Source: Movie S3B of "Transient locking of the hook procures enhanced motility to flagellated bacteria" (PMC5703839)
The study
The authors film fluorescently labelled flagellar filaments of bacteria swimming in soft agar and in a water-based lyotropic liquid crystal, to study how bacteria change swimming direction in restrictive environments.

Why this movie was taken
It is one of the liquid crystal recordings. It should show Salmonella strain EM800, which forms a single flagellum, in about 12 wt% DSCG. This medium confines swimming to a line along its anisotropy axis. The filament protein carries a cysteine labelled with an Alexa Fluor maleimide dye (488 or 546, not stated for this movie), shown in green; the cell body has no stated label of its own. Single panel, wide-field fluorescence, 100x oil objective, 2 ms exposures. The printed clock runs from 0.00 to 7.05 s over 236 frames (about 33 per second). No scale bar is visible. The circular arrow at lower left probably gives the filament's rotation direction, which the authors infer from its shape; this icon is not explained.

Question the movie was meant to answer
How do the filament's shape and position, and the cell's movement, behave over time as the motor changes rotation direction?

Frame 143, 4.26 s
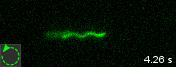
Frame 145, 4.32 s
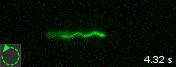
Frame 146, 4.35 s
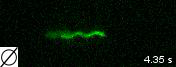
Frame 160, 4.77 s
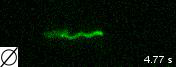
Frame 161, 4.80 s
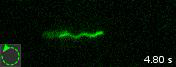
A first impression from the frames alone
Aborted change at the filament base: the filament stops, is drawn toward the body, then fully re-extends and restarts in the same direction. Seen: at 4.35 s the outward waves stop within about one or two frames. By about 4.62 s the free end has withdrawn by roughly a third of a wavelength and a thick, loop-like bend overlies the body haze. By 4.77 s the bend is nearly gone and the end is out again. At 4.80 s the outward waves resume and the cell continues body first. The outer waves keep normal-type spacing throughout. Known from other work: clockwise torque can convert filaments to right-handed forms, starting near the motor. Inference: a very short clockwise episode began a change at the base that was cancelled before it spread, so a switch of the motor need not reorient the filament or reverse the cell in this medium. Handedness and motor sense are not resolved, so folding at the hook without any switch remains possible.

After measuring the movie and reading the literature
Flagellum base folds briefly, then springs back
A swimming Salmonella stops, its single flagellum is pulled almost one micrometre toward the body and pushed back out within about half a second, and the cell swims on in the same direction; the paper already reports this as an "incomplete reversal".

What counts against the reader's cause comes first: the tests that would decide it (counterclockwise-locked cells, three-dimensional handedness) cannot be run on these movies, and the one pitch measurement possible shows no conversion of the outer filament.

The event itself is real. The cell swims body first, pushed by one flagellum with outward waves. At frames 145-146 the waves nearly stop and the body slows from about 8.9 to 1.7 px/s. For about five frames length is unchanged. Over frames 151-156 the free end is drawn in and end-to-end length falls from 60.8 to 54.1 px, about 0.38 of a wavelength; no other excursion exceeds 1.6 px. An arc appears beside the body; the accompanying rise in vertical spread is small but not matched in 202 other windows. By frame 160 the filament is out again, waves resume and the cell continues the same way.

The same draw-in and return occurs in S3A, S3C and S2C, so in 4 of 4 case B events examined, and in 3 of 5 other movies opened. S4A, a continuous run, lacks it; its length change follows a lasting change of filament form. S5A was not scored.

The source paper reports this event and cites this movie. Case B, "incomplete reversal", was counted in 14 of 146 switches, drawn in Fig. 5B and shown from S3A in Fig. 6B. The on-screen icon marks no rotation for exactly these frames. That a switch need not reverse the cell is also stated.

The interpretation is partly supported. A brief, cancelled clockwise episode is also the authors' reading. They attribute the fold to a locked hook swinging a normal filament, not to a right-handed change at the base. Neither hook nor motor sense is visible here, and a very short converted segment is not excluded. Folding without a switch is possible, since reversal without switching is known elsewhere (PMC7326100), but less likely.

One detail was not found in the paper. In this movie and S3A the tip retreats about 6 px while crests move only 1.5-2.8 px, as if the filament slid along its own track. In S2C the lag is weaker, and in S3C crests move with the tip. The effect is therefore not general, and rotation is inferred from projections. Overall: real, repeatable and already published.

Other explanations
1) Reader's version: clockwise torque starts a right-handed form at the base and this is cancelled (about 10%). For: in case C conversion starts at the proximal end. Against: no short-pitch segment seen, outer wavelength not shortened, and the authors argue against polymorphism as the cause. The base is unresolved, so a very short converted segment remains possible. 2) Folding at hook or filament, or motor stall, without a switch (about 5%). For: cheY-deletion cells can reverse without switching (PMC7326100), and motor sense is not visible here. Against: rotation stops before the fold; a later wave slowing at frames 212-225, under an unchanged CCW icon, shows no comparable shortening. That is one case, and its cause is unknown. 3) Defocus, tilt or tip fading (below 2%): the tip stays bright, signal is flat and extra filament appears at the base.

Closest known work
PMC5703839 (source, opened): same event, same movie, named case B; differs from the reader only in proposed cause (locked hook, not an aborted polymorphic change). Nothing is left as new in the finding as written. PMC7326100 (opened at passages): reversal without motor switching in cheY-deletion E. coli with normal filaments; differs in bundles, swarm or bulk-grown cells and completed reversals. PMC11853445 (opened at passages): review of motility states; the passages do not treat this event. Titles and openings only: PMC9133114 (dynamic stiffening of the hook), PMC9198570 (R. sphaeroides stops with filament form change).

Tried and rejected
First body-edge detector caught the icon; replaced. Repeated frames, bleaching, defocus and drift were checked and rejected. No shortening of outer pitch found. Second slowing (frames 212-225): tip and body slow, length stays 58-60 px, wavelength fit becomes unreliable, not pursued. My first statement that only two events could be tested for crest lag was wrong: S3C and S2C were then run, and S3C spoke against a general effect. My first figure for the S4A length change (3-4 px) was too low.

